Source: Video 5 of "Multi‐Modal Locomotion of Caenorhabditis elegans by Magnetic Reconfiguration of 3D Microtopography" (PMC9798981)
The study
The authors put living C. elegans in buffer on arrays of flexible micropillars (silicone rubber, PDMS, with iron particles). A magnetic field changes the pillars' shape and spacing, and the authors film how worms move among them.

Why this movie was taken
It compares three strains on one pillar layout. Panels, top to bottom: wild type (N2, adult); trp-4(sy695), labelled head and tail mutant (young adult); mec-4(e1339), labelled body mutant (young adult). Both mutants have mechanosensory defects; stages were chosen to give similar body widths. The field is 0.6 T (arrow B, pointing right); at this field pillars twist and neighbouring tops join in pairs. Video-microscope view, no fluorescence; grey blocks are pillars. Worms are transparent, so a drawn curved arrow marks each one: white body, blue head. The red dotted arrow and the word Goal are also drawn on. A title card comes first. Labelled real-time; each panel has its own clock (apparently seconds:milliseconds). Scale bars 200 µm.

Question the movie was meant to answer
How does each strain move among the twisted, paired pillars, and do the strains differ in path, body shape or speed?

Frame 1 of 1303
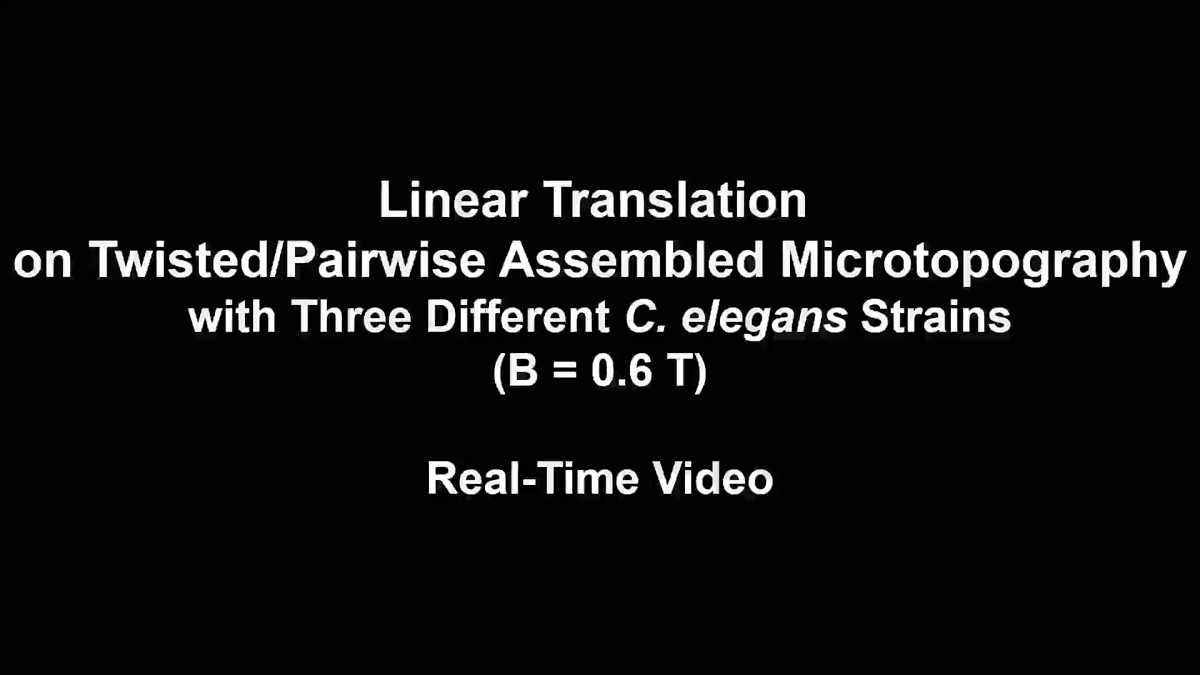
The system is a crawling nematode pushing through an obstacle field while its nervous system reads its own bending and its contacts. In C. elegans, motor neurons contract dorsal and ventral body-wall muscle alternately, and the bends travel from head to tail. Pressed against something solid, those bends become thrust, so closely spaced pillars can act both as footholds and as walls that set the path.

Mechanosensation could tune this at two levels. From other work, TRP-4 is a force-gated channel in the dopaminergic neurons that sense texture (CEP, ADE, PDE) and in DVA, a tail neuron that reports body stretch; its loss tends to exaggerate body bends. MEC-4 forms the DEG/ENaC channel of the touch receptor neurons along the body wall, and its loss abolishes the response to gentle body touch. Comparing both mutants with wild type asks whether moving between paired pillars needs these senses, or whether muscle rhythm and physical confinement are enough.

No worm is visible yet, so posture, path and speed are unknown for all three strains. The title card announces "linear translation" at 0.6 T in real time, which suggests the authors saw fairly straight travel, but that remains to be checked against the animals.

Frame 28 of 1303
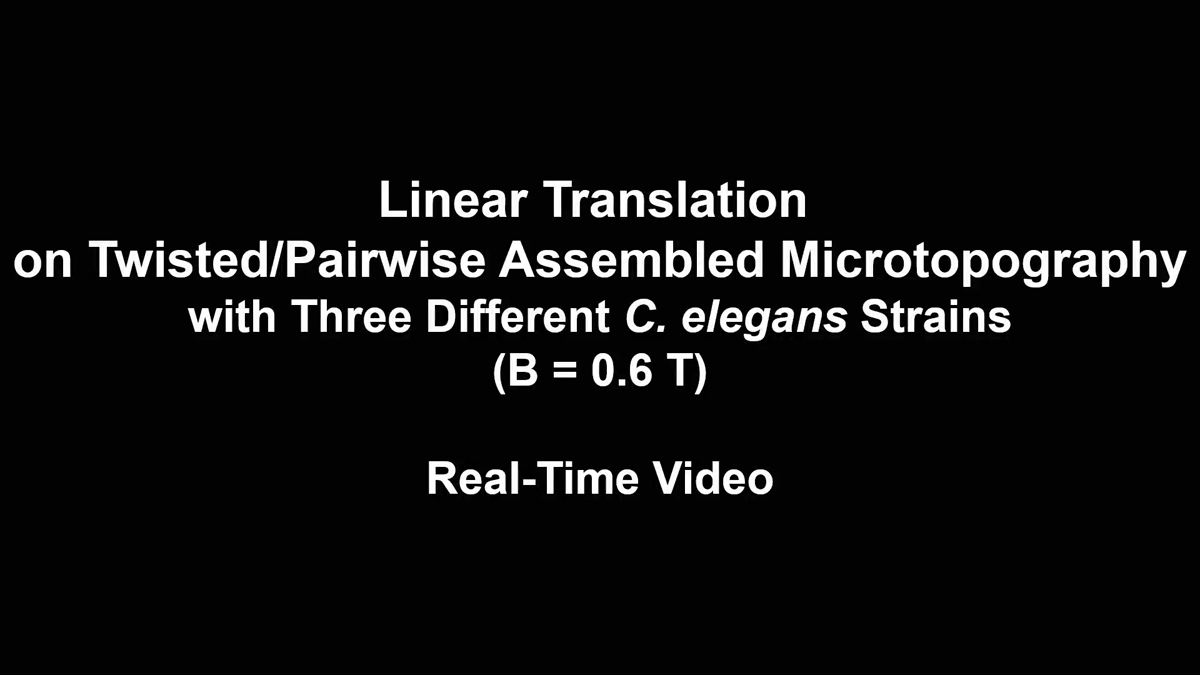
No worm has appeared yet, because the title card is still on screen, so this interval says nothing about how wild-type, trp-4 or mec-4 animals bend, steer or advance. The lack of motion is not a pause by the animals, and the comparison of the three strains has yet to begin.

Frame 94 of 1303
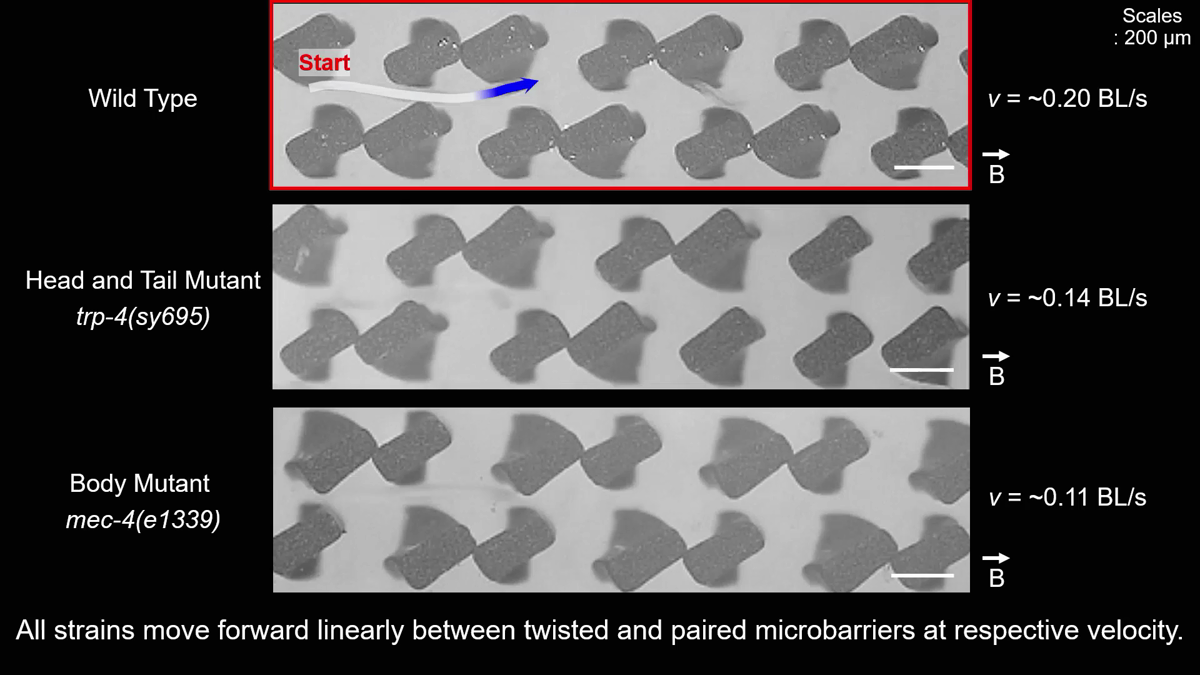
The wild-type adult is at its start, lying lengthwise in the corridor between two rows of paired pillars, with its head leading along the field direction. The drawn body is only gently curved, about 0.8 mm long by the scale bar, far from the deep bends a worm makes when swimming freely in buffer. At the pillar tips the clear width falls to roughly 0.05 mm, probably near the animal's own width, but between tips it opens to about 0.2 mm or more. The pillars can therefore pinch a muscle-driven bend at certain points and leave it room elsewhere. A single posture cannot separate this from an active change of gait driven by mechanosensation.

Neither mutant is marked yet, and no travel has been shown. The authors' printed speeds are about 0.20 body lengths per second for wild type, 0.14 for trp-4 and 0.11 for mec-4, with all three moving linearly. If so, losing either channel would leave forward movement intact but slower, although age and variation between individuals could also contribute.

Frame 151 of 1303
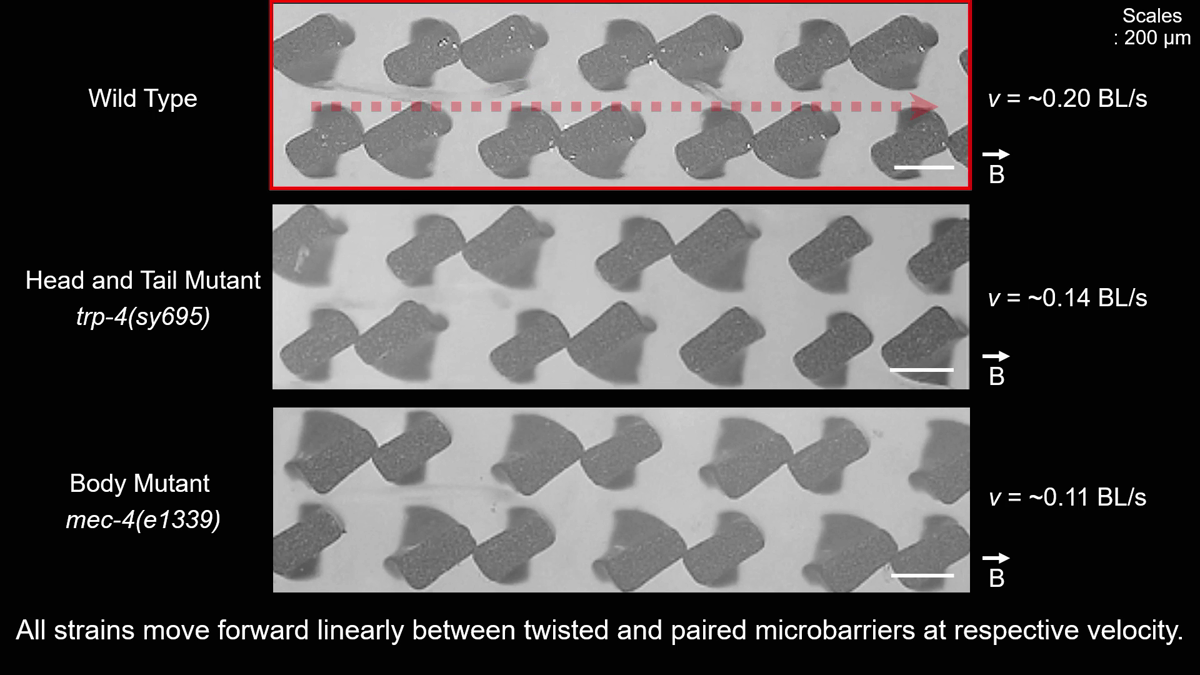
The wild-type worm has not advanced over this interval. With the drawn body removed, the transparent animal itself shows as a faint, thin, slightly bent outline in the same place and posture. All three panels look frozen and no clock is running, so this is probably a held image and says nothing about whether the worm pauses.

The worm's own outline makes the mechanics easier to judge. Its middle dips toward the tip of a pillar in one row, while its tail and head regions lie beside pillars of the opposite row. Such alternating supports could let a shallow bend push off both walls as muscle contraction carries it backward, though actual contact and force cannot be seen.

The animal is not alone. Ahead of it, a second thin, worm-like outline slants into the corridor from the gap between two pillar pairs, which suggests that a worm can fit through the rows as well as along them. The dotted arrow gives the authors' straight route, not a path already travelled. Faint elongated shapes in the mutant corridors are probably the trp-4 and mec-4 worms, also roughly aligned with their rows, but their heads and bends cannot yet be made out.

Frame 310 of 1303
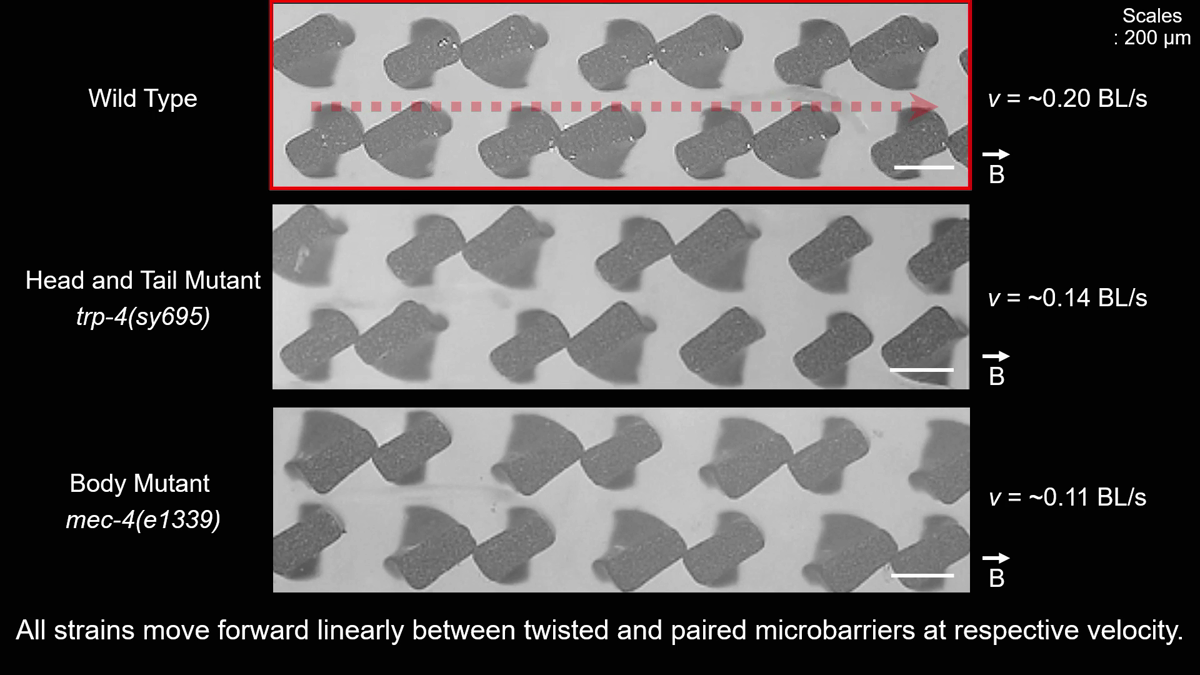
The wild-type worm is now travelling forward along the corridor, and its body is beating fast. Its trunk switches between an arch toward one row and a sag toward the other about every 0.46 s, or 2.2 Hz, as dorsal and ventral muscle alternate. That is near the 1.5-1.9 Hz other workers report for worms swimming in buffer or among posts (PMC2430527), so the pillars have shaped a swimming-like beat more than they have slowed it to a crawl.

Over about 5.3 s the worm advances roughly one and a half body lengths, near 0.22 mm/s and only about 0.1 mm per beat, so most of each bend probably slips through the fluid. Its head gains little for the first second, then moves on fairly evenly. The arches are not all shallow: early ones span nearly 0.2 mm across the corridor. The head swings against pillar flanks, into the notch where two pillars join and toward a gap, and comes back each time without the body turning or reversing. Contact forces and touch signalling remain unseen.

The second worm slants through that same gap. It stays there for more than half of the run, with a thin end dipping back into the corridor, then leaves shortly before the wild-type head swings that way. The gap is therefore passable. Both mutants are unchanged, probably held until their turn.

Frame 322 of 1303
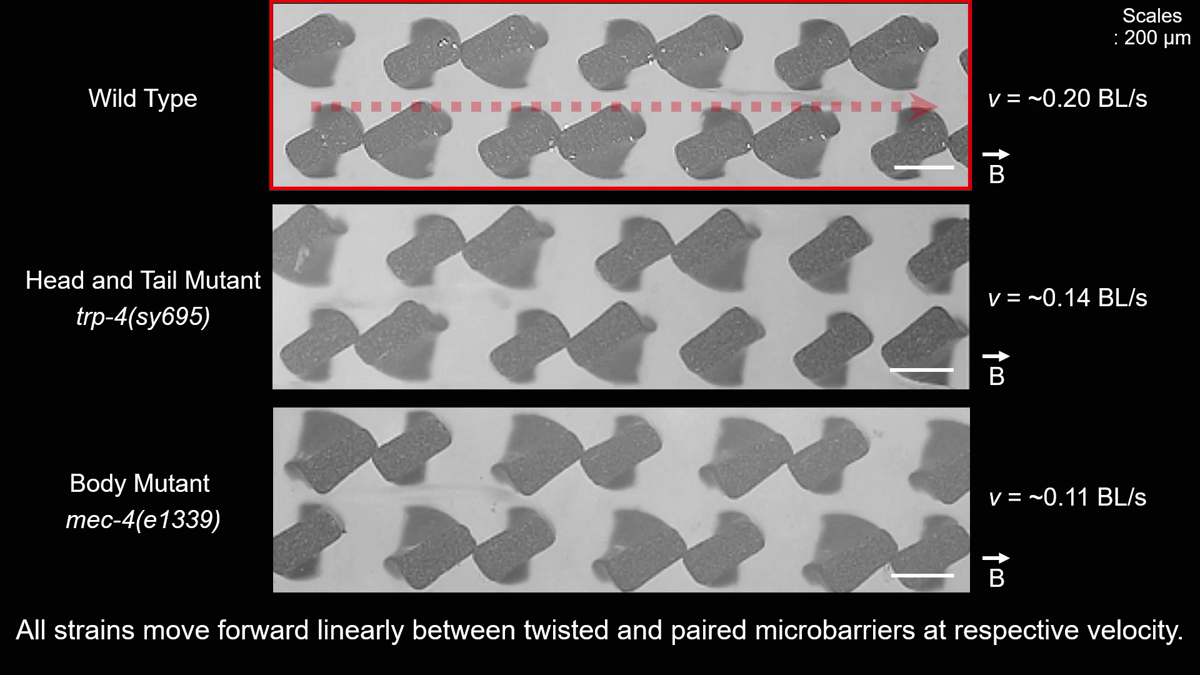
The wild-type worm completes most of one body beat here, as body-wall muscle on one side relaxes and the opposite side takes over. Its trunk first arches strongly while the head end drops into the mouth of the gap just past a pillar pair, so that the body spans about 0.15 mm across the corridor. The head then comes back out toward the dotted route while the raised part of the trunk appears farther back, and finally the visible body lies almost straight between the rows. This fits a bend passing from head to tail, though the body is too faint to trace fully.

The head therefore samples the gap without the body following it. The withdrawal comes at the same pace as the earlier beats, about 0.4 s from dip to straight, so the normal side-to-side swing is enough to explain it. A correction after touching a pillar is possible, but no contact can be made out. Forward progress is small over so short a time. The trp-4 and mec-4 panels remain unchanged.

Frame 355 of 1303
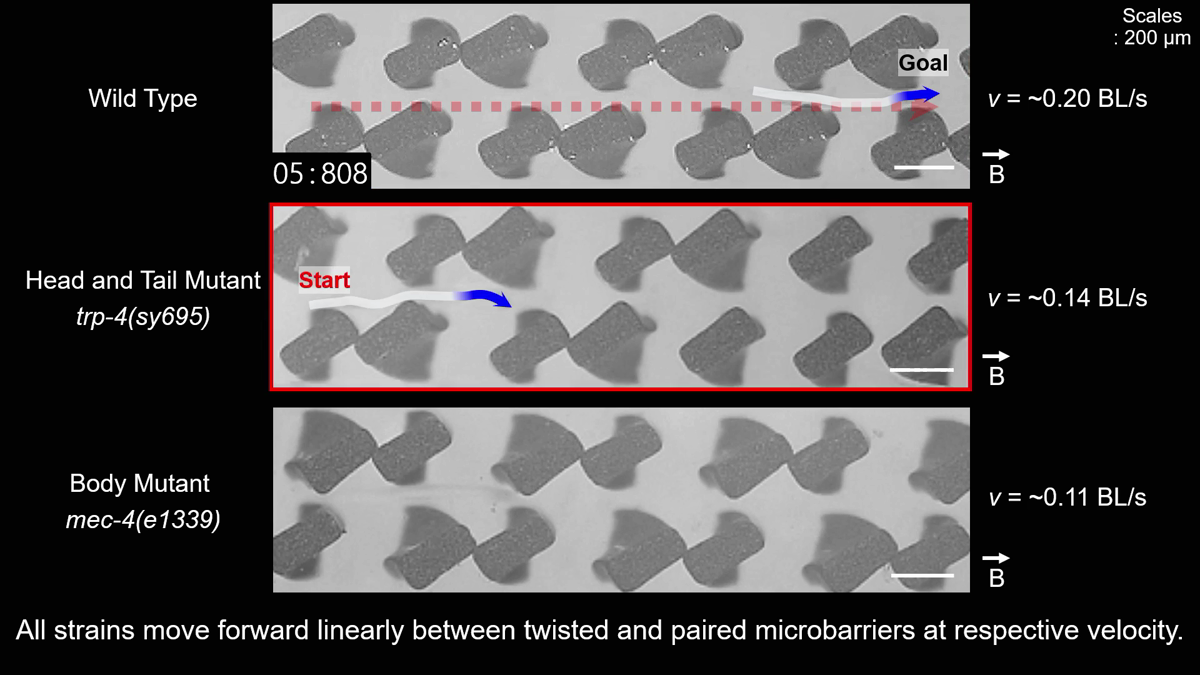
The wild-type worm has ended its run almost straight, with a shallow sag in the trunk and its head tilted slightly up, still between the rows. It therefore kept to the corridor, with its head swings never carrying the body into a gap. The clock stops at 5.808 s, during which the head moved about 1.36 mm, or 0.23 mm/s. With the start length of 0.77 mm that is about 0.3 body lengths per second, above the printed 0.20. The printed value would need a body near 1.2 mm, or may average several animals. The drawn body is shorter here (about 0.6 mm), but a faint tail trace extends behind it, so the animal itself has not shortened.

The trp-4 mutant is now marked at its start, held still. Its trunk ripples weakly, rising over a pillar tip, while its head curves down toward the next pair. The exaggerated bending reported for trp-4 elsewhere is not evident in this one posture. Farther along its route several pillars stand unpaired, so confinement there may be looser than for wild type, complicating any speed comparison. The mec-4 panel is unchanged.

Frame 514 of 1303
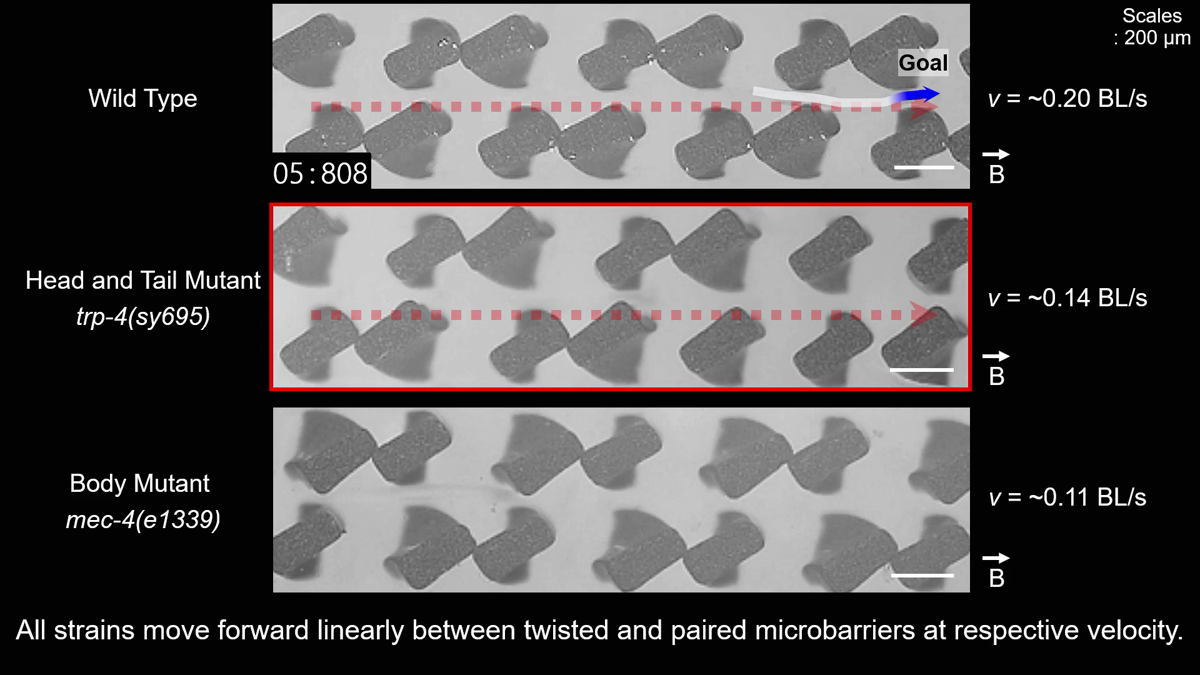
The trp-4 mutant is now moving forward, so losing this channel has not stopped its muscle rhythm from driving it along the corridor. After a held start it makes one large, slow swing. Its trunk sags while the head end lifts beside a pillar pair, then flips into a pronounced arch under that pair while the front curves down into the notch of a pair in the opposite row. It then straightens and stays nearly flat through the rest of the interval, with no reversal and no body turn into a gap.

This arch spans about 0.19 mm across the corridor, no more than the largest wild-type arches (0.18 mm). It therefore gives no evidence here for the deeper bends seen in other work when DVA lacks TRP-4 (PMC4281349). The corridor walls may hide such an effect, and one bend is too few to exclude it.

What differs is the timing: wild type beat steadily about twice a second, while no regular period can be found in this stretch. The head advances roughly 0.4 mm in about 3 s, near 0.14 mm/s, slower than wild type. The mec-4 panel remains held.

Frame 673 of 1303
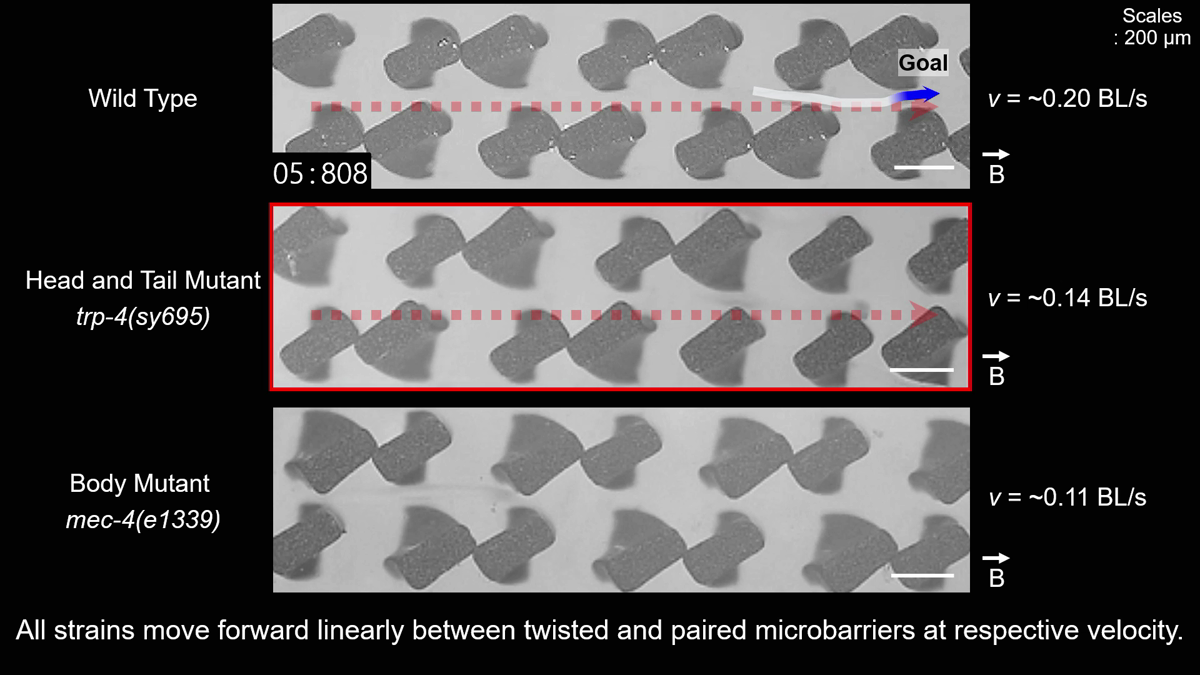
The trp-4 mutant keeps moving forward, but in an uneven way that depends on where its head is. Early on its trunk bows strongly into a U, with head and tail ends both lifted toward one row, then reverses. Soon afterwards the head dives into the gap between the last lower pair and the first unpaired pillar, and pulls out again. So large bends do return, spanning about 0.13-0.14 mm, though none is as large as its first arch.

The head then stays beside the last complete pair of the opposite row for about 2 s and gains little ground while the body keeps beating, about once every 0.8 s. Muscle rhythm continues without useful advance there, perhaps because the pillars block the head or because the bends slip. Once past that pair it moves on among the unpaired pillars, where it dips once beside the first one and comes back to the route.

The animal covers roughly 0.7 mm in 5.3 s, near 0.13 mm/s. It crosses the more open stretch without turning or reversing, so tight confinement may not be needed at every moment to hold its heading. Its own rhythm, and perhaps senses other than TRP-4, probably help. The mec-4 panel remains held.

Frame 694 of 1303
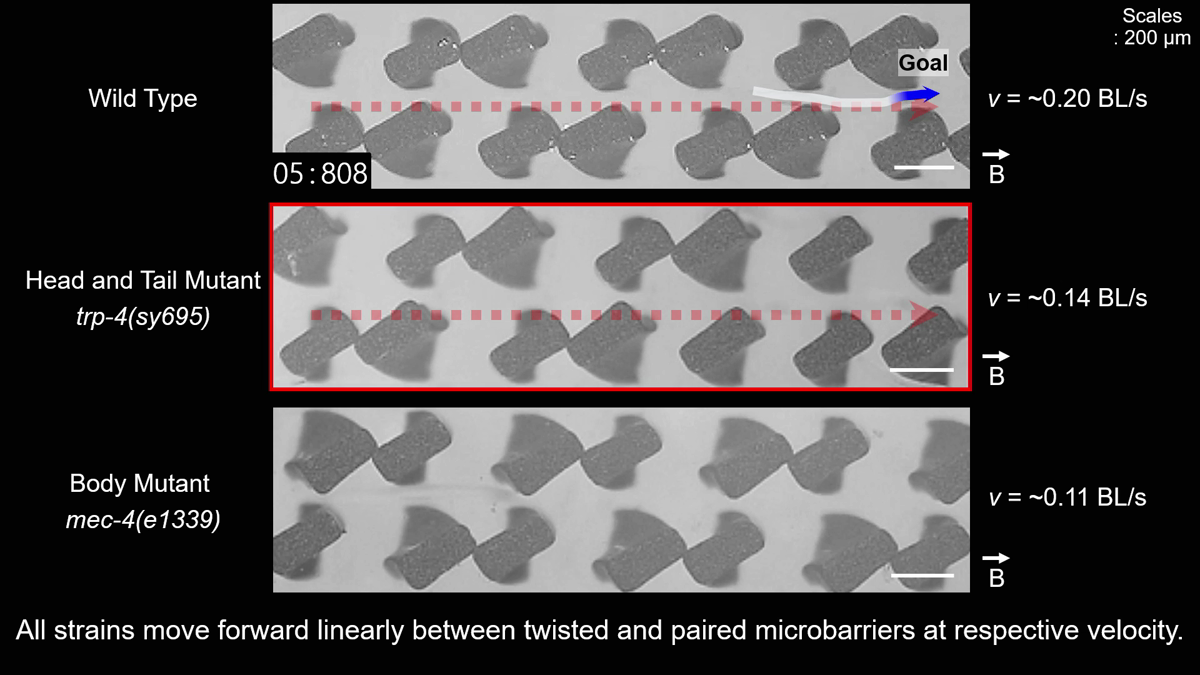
The trp-4 mutant eases its front end past the second-to-last unpaired pillar and extends it toward the goal. A small dark, hooked segment beside that pillar's upper corner is probably its head end, with a faint trunk trailing behind. It unhooks, the body straightens just above the pillar, and the front reaches the edge of the next pillar, roughly 0.2 mm on in about 0.6 s. This fits a local bend relaxing as the muscle on its inner side lets go and the head swings forward again. Part of that gain may be unfolding of the curled head and not travel of the whole body.

The head lies close enough to the pillar for contact, but no deflection or recoil shows that the worm felt it. TRP-4 loss removes only some of its mechanical senses, so touch receptors using MEC-4 could still respond. The worm shows no reversal or turn into a gap. The mec-4 panel remains held.

